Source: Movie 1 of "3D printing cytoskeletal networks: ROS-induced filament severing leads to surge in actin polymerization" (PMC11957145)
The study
The authors work with purified proteins, without cells. They illuminate fluorescently labelled rabbit skeletal muscle actin in a thin sealed chamber and test how exciting the fluorophores affects actin assembly.

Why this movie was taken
It follows a polymerizing actin sample inside the region exposed to high light intensity. The confocal laser serves for both exposure and imaging, so the field of view is probably the exposed region. Green is the labelled actin; the exact dye and actin concentration are not given for this file. The mix typically contains methyl cellulose, a crowder that bundles filaments. Single panel, 160 frames, about 38 s apart (from the printed clock), 0 to 6042 s. Scale bar 10 µm.

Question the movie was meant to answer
How do the amount and appearance of actin structures in the exposed region change over time, if at all?

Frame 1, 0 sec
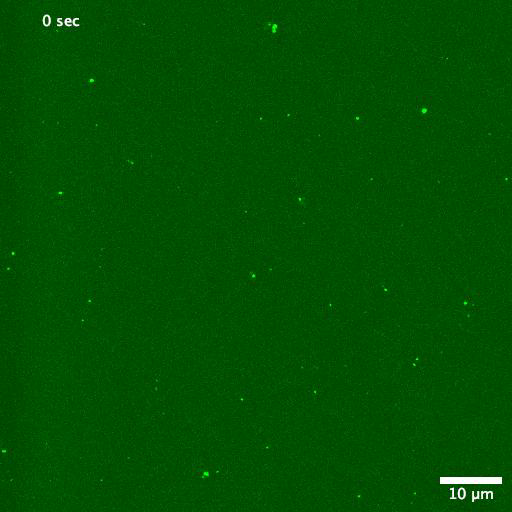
The system is purified muscle actin carrying a fluorescent dye, and at time zero nearly all of it is still dispersed, with no filament network yet. Actin monomers (G-actin) bind ATP. Once salt and magnesium are added, they slowly form unstable nuclei of about three subunits, which then elongate quickly, mainly at the barbed end. ATP is hydrolysed within the filament, and growth continues until the free monomer falls to the critical concentration. Methyl cellulose, if present as usual here, crowds filaments together into bundles thick enough to resolve. With no cellular regulators present, assembly depends on nucleation, elongation, subunit loss and breakage.

The experiment asks whether exciting the dye alters that balance. Excited fluorophores can generate reactive oxygen species, which in other work oxidise actin and can impair polymerization or damage filaments, while bleaching could dim the label without any loss of polymer.

In this frame the labelled actin forms an even haze, as expected for monomers and perhaps filaments too short or mobile to resolve. The scattered puncta, mostly under 1 µm, have no filaments extending from them. They are probably small aggregates carried over from the preparation, though some could be early oligomers or short filaments seen as dots.

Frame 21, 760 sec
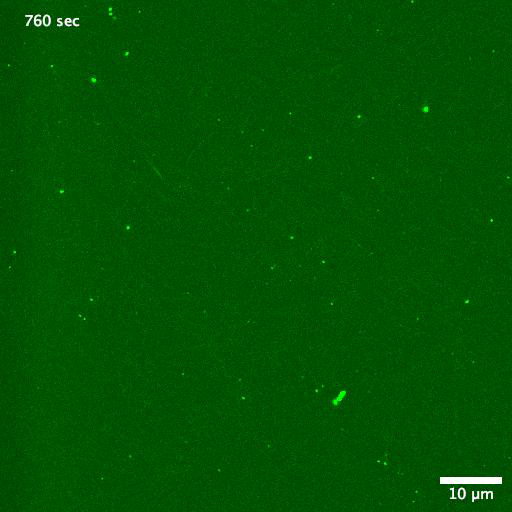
Actin is still mostly dispersed after almost 13 minutes, but the first resolvable polymer is probably appearing. At 760 s a faint, straight streak about 3 µm long stands out from the haze, with perhaps one or two fainter ones nearby, as expected for a thin bundle or filament pressed into focus by the crowder. A trace of it lies just above the noise at the same place from about 570 s, then roughly triples in contrast in one interval, so it probably formed earlier and settled or bundled into view. The timing fits a nucleation lag followed by slow elongation, although filaments too thin, mobile or out of focus would be missed. Low monomer concentration or light-damaged actin could also slow assembly, and this field alone cannot separate them.

Several puncta stay in place throughout without sprouting filaments, which favours surface-stuck aggregates over active nuclei. Others come and go, so they are probably diffusing through the focal plane. The bright, roughly 3 µm rod is a clump seen nearby since about 608 s as a lobed body that changes outline, so it is tumbling rather than growing as a bundle. The haze stays level or rises slightly, so no large monomer depletion or net bleaching shows.

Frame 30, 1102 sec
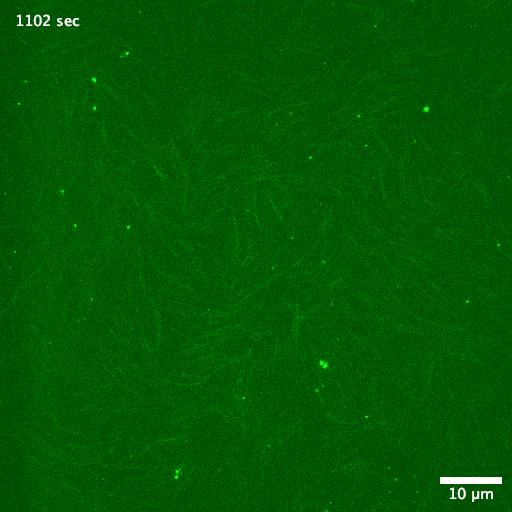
Actin is now assembling across the whole exposed field, so the nucleation lag is ending and visible polymer is building up. Only a few faint streaks show until about 910 s, but by 1064 s thin, gently curved filaments or small bundles, several micrometres long, are widespread. Such a delayed, accelerating rise fits new nuclei adding growing ends while existing filaments elongate. Bundling by methyl cellulose, or its pushing filaments into the focal plane, could also make earlier polymer suddenly visible.

Neighbouring filaments run roughly parallel in local patches, probably because crowding favours side-by-side packing. The streak seen at 760 s persists among them, supporting its identity as early polymer. The puncta still sprout nothing, and the rod tumbles, changes shape and drifts, as expected for a loose clump.

Illumination has therefore not blocked assembly so far, but without an unexposed field, whether it slows or speeds it remains open. The remaining haze probably includes both monomer and unresolved filaments.

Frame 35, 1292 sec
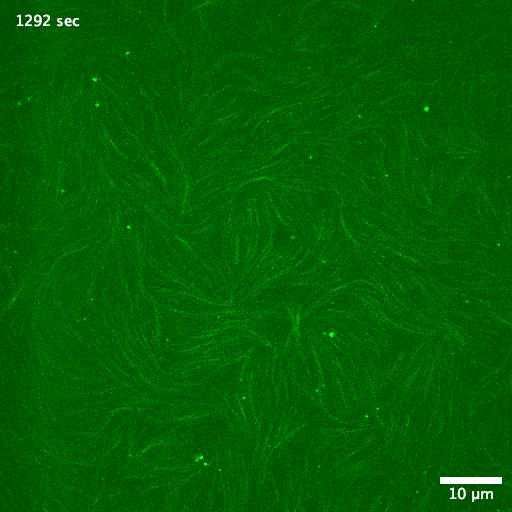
Actin assembly continues steadily, and filaments or thin bundles now fill most of the exposed field as a dense, swirling layer. They become more numerous, longer and clearer from frame to frame, as expected if elongation adds polymer while crowding gathers filaments into bundles. Brightness alone cannot separate these contributions.

The new polymer mostly reinforces the earlier layout. The short, pinched bundle near the centre stays in place and sharpens, and the fan of filaments beside it keeps its convergence point. Neighbours align locally, but the patches meet at bends and fans, resembling a nematic layer with orientational defects. Their orientation was probably set early, when filaments were shorter and freer to turn, and then held by crowding and entanglement.

The multi-lobed clump still tumbles and shifts by several micrometres, so it is not firmly trapped, perhaps because it lies beside the filament layer. The persistent haze suggests that unresolved actin remains. No light-induced loss of polymer is visible yet.

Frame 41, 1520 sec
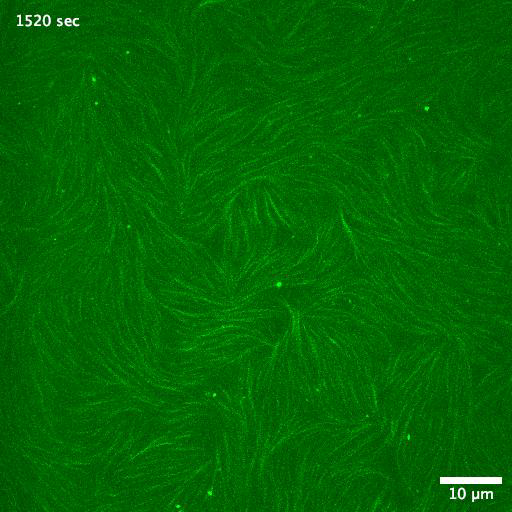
Actin keeps adding to the filament layer, but now the gain is more in reinforcement than in new ground covered. Filaments and bundles grow denser and more distinct between 1292 and 1520 s, despite a brief dip in contrast near 1406 s that recovers, so it is probably focus rather than depolymerization. Continued elongation and lateral gathering by the crowder would both do this.

The large-scale orientation pattern holds, yet its strands still adjust. Below the central arch, faint filaments sharpen into several splayed bundles, while some earlier streaks nearby fade or shift. The layer is therefore constrained but not frozen, probably because filaments slide, bend and merge with their neighbours.

A loose clump comes up against the pinched bundle, appears along its lower part, then lies several micrometres away by 1482 s without visibly distorting it. That supports weak attachment, or motion in an adjacent plane. Light exposure still causes no visible net loss of polymer.

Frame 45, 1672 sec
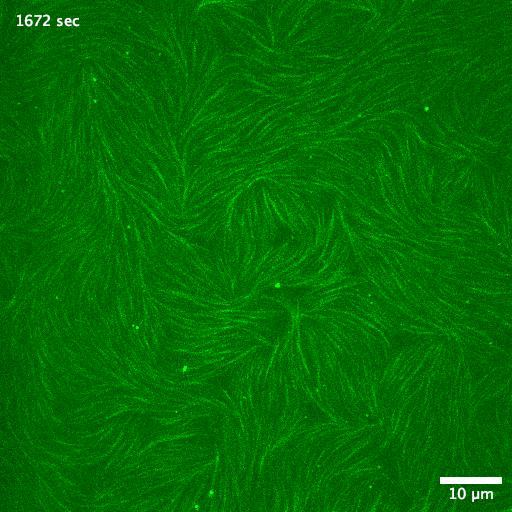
Actin is still assembling at 1672 s, and the filament layer becomes denser and sharper across the exposed field with no sign of levelling off. Fine bundles now fill areas that were only faintly streaked at 1520 s, including the curved strands between the central arch and its neighbouring fan. Elongation from the remaining monomer, together with crowder-driven packing, would explain this.

The orientation pattern persists, but its bends and fans become better defined. The strands under the arch now gather toward its apex, while the pinched bundle stays put as its splayed ends extend or become visible. Longer, thicker bundles resist bending, so the strain is probably concentrated at these defect-like sites. Small actin-poor patches remain beside the pinched bundle and under the arch, perhaps because filaments pack poorly there or lie out of focus.

Small clumps still appear and shift, so the dense layer does not trap everything. Continued illumination has caused no visible net disassembly, although slower growth than in unexposed actin cannot be excluded.

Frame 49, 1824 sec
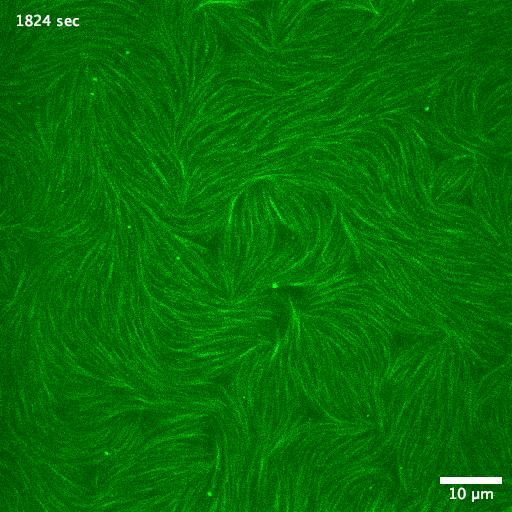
Actin is still being added to the layer, but more slowly: the field brightens by only about 3 percent between 1672 and 1824 s and stops gaining after 1786 s, as expected when free monomer runs low. Strands along the arch and its flank strengthen gradually until 1786 s. At 1824 s they turn crisper across the whole field and the spaces between them darken within one interval. Bundling would move polymer from gaps into strands in this way, but so sudden a change may also be a small focus shift. The actin-poor, roughly triangular gap beside the arch is sharply bounded by then. Three differently oriented patches meet there, as at a trefoil-like nematic defect, and stiff bundles probably cannot bend into such a core.

The pinched bundle is less fixed than earlier notes implied. The gap beside its waist widens from about 1748 s, and one lower arm becomes more separate, perhaps as filaments slide or bundle with neighbours.

A bundle ends at a nearby stationary punctum. That punctum was absent at 1444 s and has rested there, moving about 1 µm or less, since it was first seen in about this place at 1482 s. It is therefore more likely a clump trapped by the filaments than a nucleus for them. Small clumps elsewhere still move, and there is no visible net loss of polymer under illumination.

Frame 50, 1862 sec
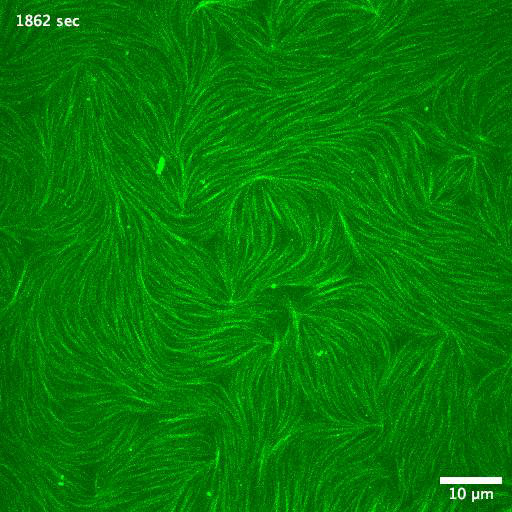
Actin's fine layer appears suddenly denser and sharper, but this step is probably not a burst of assembly or bundling. Between 1824 and 1862 s the haze and the strands brighten together by about 10 percent, evenly across the whole field, and fine detail sharpens, while immobile surface puncta gain nothing. Growth in every earlier interval was far slower, and bundling should empty the gaps rather than brighten them. A small shift of the focal plane into the filament layer explains this best, so the two frames cannot be compared for polymer amount.

The clearer view shows how the filaments are packed. The arch reads as a continuous bundle, and the fans below and to its left narrow to distinct convergence points. Without motors in the mix, these are probably not contractile asters; stiff filaments crowded side by side, held by the orientation of the surrounding layer, would give the same pattern. Strands at the edge of the actin-poor area above the pinched bundle read as fewer, thicker bundles.

The punctum at the bundle end stays put, while a compact rod about 3 µm long appears beside the V-shaped convergence without distorting neighbouring filaments. It may have come into view with the same focus shift or drifted in, so its origin is open. No net loss of polymer is visible under illumination.

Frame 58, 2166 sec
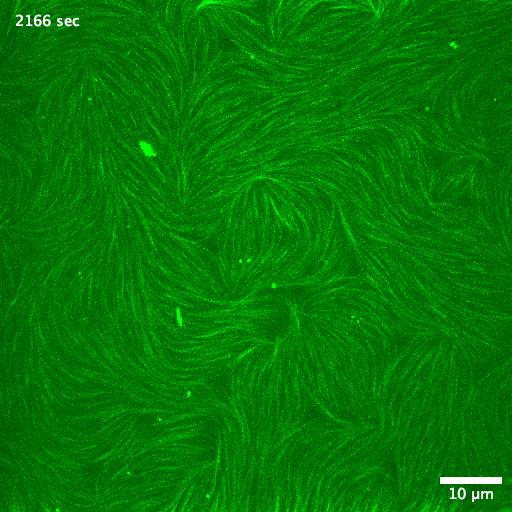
Actin's fine layer has stopped gaining and starts to weaken. After a peak around 1862 to 1900 s its strands lose contrast in almost every interval, by roughly a quarter by 2166 s. The fan below the arch loses its tight convergence point, the V-shaped bundle's tip fades, and the pinched bundle becomes thin and faint, though the large-scale orientation persists. The layer weakens in the interior, while strands along the upper border hold their contrast.

The haze between strands drops only slightly. That does not exclude bleaching, because free monomer can be replaced from outside while confined filaments cannot. Bundles may also be loosening, or filaments may be losing subunits or breaking into pieces too small to resolve, and light-driven oxidation could cause this. A slow focus drift is possible too, but the punctum beside the gap stays equally bright and sharp, and a drift should not spare one border.

The compact rod beside the V is meanwhile gaining actin: its area and summed brightness roughly double between 1862 and 2128 s as it turns and thickens, staying within a few micrometres. Filament capture or elongation would explain that, although rising further into focus may add to it. A second rod, about 3 µm long, appears left of the pinched bundle at 2166 s.

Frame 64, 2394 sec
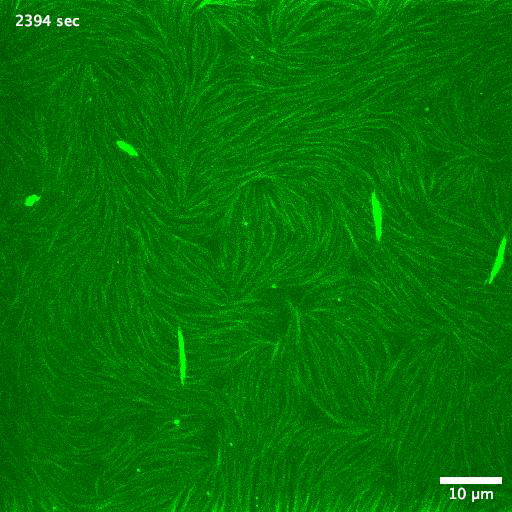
Actin is now building a second kind of structure: compact, spindle-shaped bundles much denser than the surrounding layer. The short rod left of the pinched bundle lengthens steadily from about 3 to 9 µm while shifting along its axis, and its summed brightness rises with it. Near the field's edge, another spindle appears and reaches about 8 µm. Between them, several thin rods appear by 2204 s, cross into a star that thickens by 2280 s, and by 2318 s are replaced by a single spindle, so they probably zipped together side by side. Crowder-driven attraction would favour that merging and the tapered shape, like actin tactoids in other work; elongation and capture of filaments could both supply growth.

The coordinated gain in length and brightness shows that these rods are growing assemblies rather than inert drifting aggregates. The fat rod beside the V-shaped convergence, by contrast, no longer gains clearly. The fine layer keeps softening but retains its orientation, perhaps losing actin to the spindles, or through light damage or focus drift. One spindle lies across neighbouring strands, suggesting a slightly different plane. Whether light triggers spindles needs an unexposed control.

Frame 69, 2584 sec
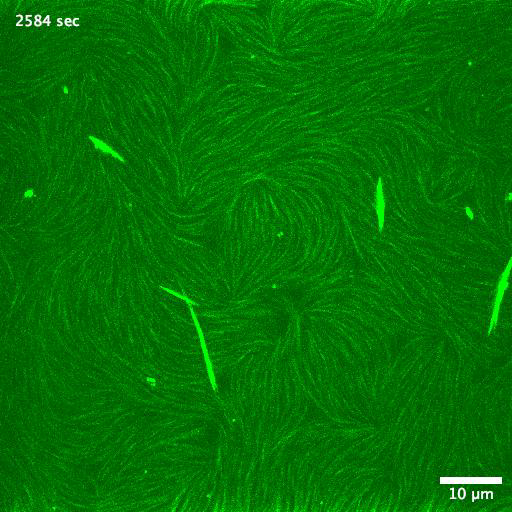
Actin is still building the dense spindles while the fine layer keeps its orientation and changes little. The spindle left of the pinched bundle extends from about 9 to 15 µm, fairly steadily, as it tilts. From 2508 s a thin rod meets its upper tip and lengthens to about 6 µm, forming a kinked junction. Crowding probably holds them together, although capture of a passing bundle and growth from the tip both fit. The spindle near the field's edge also lengthens, beyond 12 µm, while the one nearer the arch gains only about 1 µm, so growth is uneven. Elongation, end-to-end joining or sliding could contribute.

Not every length change is assembly. A slim, roughly 8 µm rod appears abruptly at 2432 s, fades and is gone by 2508 s, and the upper-left rod lengthens and shortens as it turns, probably through tilting or drifting across the focal plane. Spindles are therefore probably mobile beside the layer rather than embedded in it, and some may have formed out of view.

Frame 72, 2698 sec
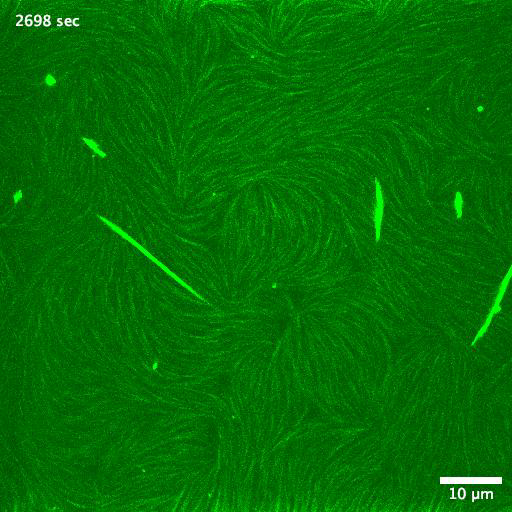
The dense actin spindles are still lengthening, and the most striking change now looks like end-to-end joining. The kinked pair left of the pinched bundle dims by 2622 s into two separated, faint segments. By 2660 s a single thin bundle about 20 µm long lies up and to the left, and by 2698 s it is bright, nearly straight and about 22 µm long. The pair's summed length was about 21 µm, so the two probably aligned and fused while tilting through the focal plane. Crowding favours this because overlapping tips bury more surface, and bundle stiffness then straightens the kink. With the middle out of view at 2622 s, replacement by another bundle remains possible.

The spindle nearer the arch grows from about 8.5 to 10 µm, and the short rod beyond it roughly doubles to 4 µm, partly perhaps through tilting. The upper-left rod appears shorter, probably for the same reason. The fine layer keeps its orientation beneath these mobile structures, with no obvious local depletion around them.

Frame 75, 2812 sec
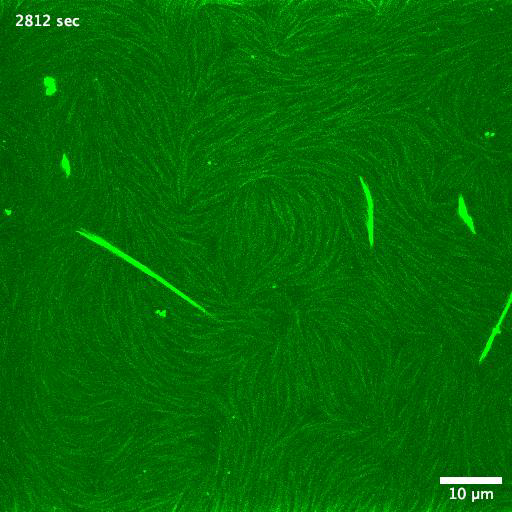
Dense actin spindles are still growing, most convincingly the short one beyond the arch, which lengthens in every frame from about 4 to 6.5 µm while turning. Its neighbour nearer the arch gains about 1.5 µm and ends up bowed. The faster rate, roughly 1.3 µm/min, is modest enough for barbed-end elongation from a micromolar or sub-micromolar monomer pool, but capture or sliding of filaments fits too, and tilting may add to it.

The long bundle remains a single structure, so the proposed end-to-end joining looks durable. It reads about 23, 21, 21 and then 26 µm as it turns, with tips fading out of focus, so its net lengthening is uncertain.

The edge spindle bends near its side bump and then straightens, so it is flexible yet elastic. The bump persists, probably as an attached clump or bundle. Beneath, the fine layer keeps its orientation and perhaps softens slightly further.

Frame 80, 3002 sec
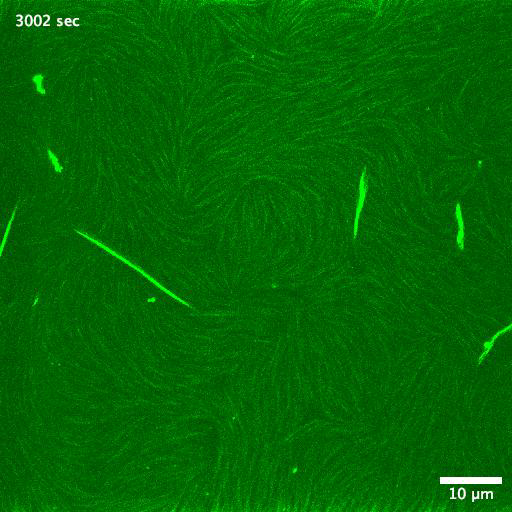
The dense actin spindles now mainly rearrange, with little clear net growth. The long bundle reads about 26 µm at first, 20 µm at 2926 s and 22 to 23 µm at 3002 s, while the spindle nearer the arch shortens to about 8 µm and returns to about 11.5 µm. Reversals this fast fit tilting through the focal plane better than loss and regrowth. The short one reaches about 9 µm, then reads 7.5 µm, so its earlier steady growth rate is less secure.

The long bundle's upper end splits at 2888 s, and by 2926 s a separate strand lies alongside. It is single again by 2964 s and thinner at 3002 s, so the strand probably zipped back, although detachment or tilting is possible. Reversible splaying suggests weak crowding attraction rather than rigid crosslinks.

The edge spindle kinks sharply at its bump by 3002 s, probably a weak joint or junction between bundles. Another thin bundle enters at the opposite edge from 2926 s. The fine layer fades further but keeps its orientation; loosening, light damage or focus drift remain possible.

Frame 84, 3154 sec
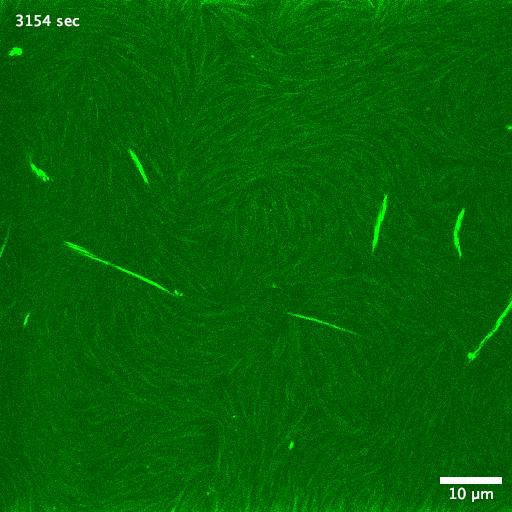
Actin in the dense bundles keeps rearranging and flexing, and two more bundles appear, though probably not both by assembly. Above and right of the long bundle, a rod emerges from about 2 µm at 3040 s to 6 µm at 3154 s, staying nearly in place while thickening. That could be elongation and filament capture, or a preformed spindle settling into focus. The thin, roughly 12 µm bundle below the arch appears between 3078 and 3116 s, then dims without lengthening, so it most likely drifted in already assembled.

The long bundle bends and partly straightens, and its upper end splays into two strands by 3154 s, so splitting recurs and supports weak lateral attraction. The edge spindle loses its kink by 3078 s and frays beside its bump at 3116 s before closing again, suggesting a compliant junction rather than a break.

The spindle nearer the arch reads about 13 µm, then 9.5 µm, probably through tilting; its neighbour shows no clear net growth. The fine layer remains faint but keeps its orientation.

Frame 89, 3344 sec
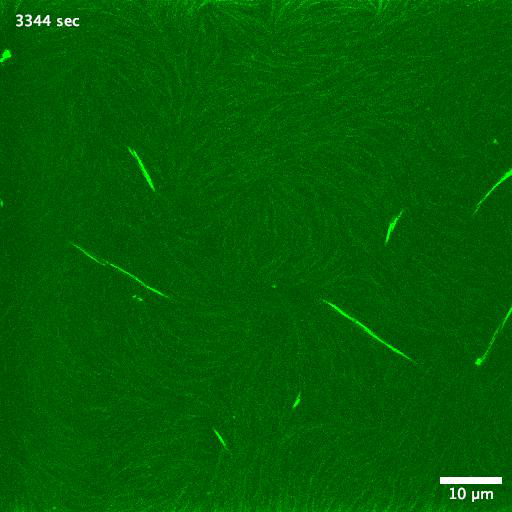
Actin in the dense bundles keeps moving and flexing, while the fine layer fades to its faintest yet, keeping only traces of its orientation. The bundle below the arch brightens and reads 12, 16, then 20 µm within 76 s before ending near 18 µm. That burst, followed by a plateau, fits a preformed bundle tilting into focus better than steady elongation.

The rod above the long bundle, after dipping to about 4 µm, lengthens in each frame to 8 µm, splaying on the way. A small rod newly appears near the lower edge and reaches about 4 µm; both could be growing or tilting.

The long bundle splays, bends and straightens, then shows an offset about 6 µm from its upper end by 3344 s. This roughly matches the shorter partner before the proposed joining, hinting at a weak overlap joint. The spindle beyond the arch drifts partly out of the field, so a visible count here would not measure total assembly.

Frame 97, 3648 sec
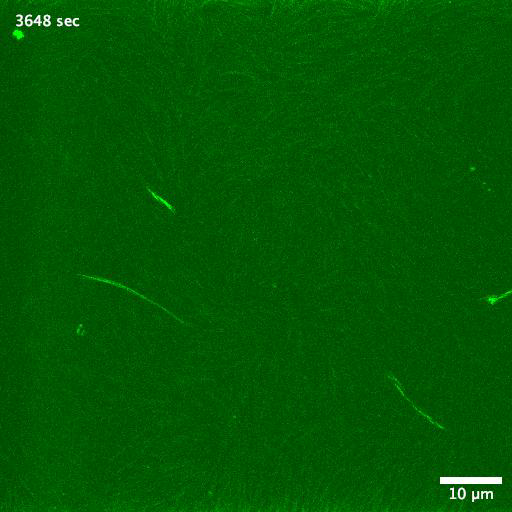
Visible actin polymer is now declining on balance, and for the first time this includes the dense bundles. The spindle nearer the arch reaches about 10 µm at 3496 s, shrinks to a 2 to 3 µm remnant by 3534 s and is gone by 3572 s; its neighbour beyond the arch has already drifted out of the field. So sudden a loss could be tilting or drifting out of focus. The bundle below the arch is more suggestive: it shortens from 18 to 13 µm by 3496 s, offsets mid-length, then frays, thins and by 3610 to 3648 s is wavy with a weak point along its length. The long bundle falls to about 7 to 9 µm but recovers to about 20 µm at 3610 s, so tilting explains that change, and its offset closes. A thin bundle roughly 35 µm long lies across the upper field at 3572 s, is partly out by 3610 s and gone by 3648 s, so it probably drifted through.

The fine layer is almost gone, with clearer filaments surviving mainly along the upper and lower borders. The stationary punctum has dimmed to about a third but has not blurred, so defocus is unlikely to be the main cause; bleaching of immobile label, or loss of actin from it, fits better. Light-driven depolymerization or severing, with fresh actin supplied from outside, would fit the bundles' weakening, while bleaching could account for part of the layer's fading.

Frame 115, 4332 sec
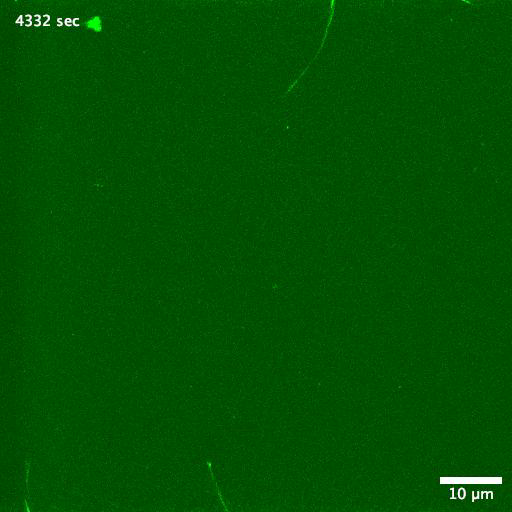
Actin is now clearly disassembling in the exposed field, and bundles break as they go. By 3686 to 3724 s the bundle below the arch falls into faint pieces, leaving only specks by 3800 s. The long bundle shows a gap at 3762 s and by 3800 s lies as two parts pointing in different directions. Its upper part, about 6 µm long and splayed, dwindles to under 3 µm by 3914 s and is gone by 3952 s. The lower part bends sharply at 3800 s; a curved, 18 to 22 µm bundle seen there from 3838 s, probably the same piece, thins and is gone by 4028 s. Severing or subunit loss explains fragments that shrink, soften and vanish better than drift alone.

The rod above them splays at 3876 s and reads about 2.5 µm at 3990 s, but returns to 4 to 5 µm by 4066 s before appearing as a curled dot at 4104 s and disappearing by 4180 s. Tilting therefore accounts for some of its shortening. The fine layer has essentially vanished by 3990 s, and no dense bundle remains in the interior by 4332 s.

The even haze remains, probably mostly monomer and tiny fragments. Because free actin can exchange with unexposed solution, that haze does not exclude bleaching of immobile polymer, but bleaching would not break or curl a bundle. The surviving bundles enter from the borders. The top one, over 35 µm long at 3876 to 3914 s, recedes and thins to roughly 18 µm, perhaps eroding where illuminated or sliding outward. Photodamage that destabilises filaments is plausible, but an unexposed control is needed.

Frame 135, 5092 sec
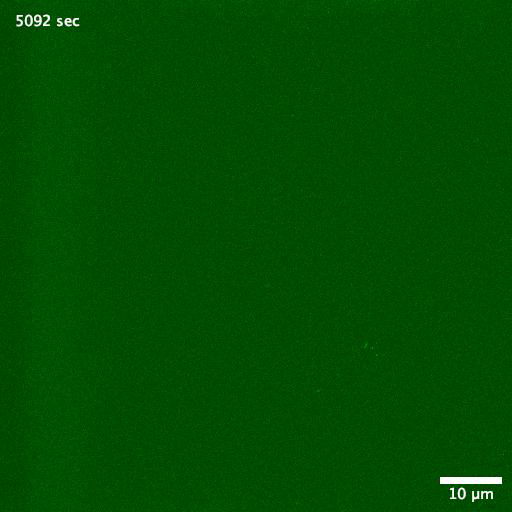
Actin in the exposed field has lost its last resolvable filaments and bundles. Between 4332 and 4446 s, the bundle entering at the top recedes from about 18 to 5 µm. At 4408 s it has a kinked stub and a separate fragment about 2 µm long lying just beyond, so it has probably broken along its length rather than only shortened from its tip. The roughly 7 µm/min retreat is about seven times the loss expected from one end of an ADP-actin filament, measured at 5.8 subunits/s (PMC3181223), which also favours severing, although outward sliding or tilting could contribute. The lower bundles leave the field by about 4520 s. A bright stub of the top bundle flickers at the border until about 4788 s and is gone by 4826 s.

No new filaments appear through 5092 s, although haze remains. If much of it is actin monomer, as is likely, that actin is probably too damaged to nucleate or elongate, or below its critical concentration; dye oxidation products could cause either.

The bright clump disappears by 4560 s, and the long-lived stationary punctum fades almost beyond recognition. The haze dims by a few percent, so some bleaching is likely. Bleaching alone would still not explain a bundle that breaks and retreats. The few remaining specks are probably stuck aggregates, drifting debris or fragments.

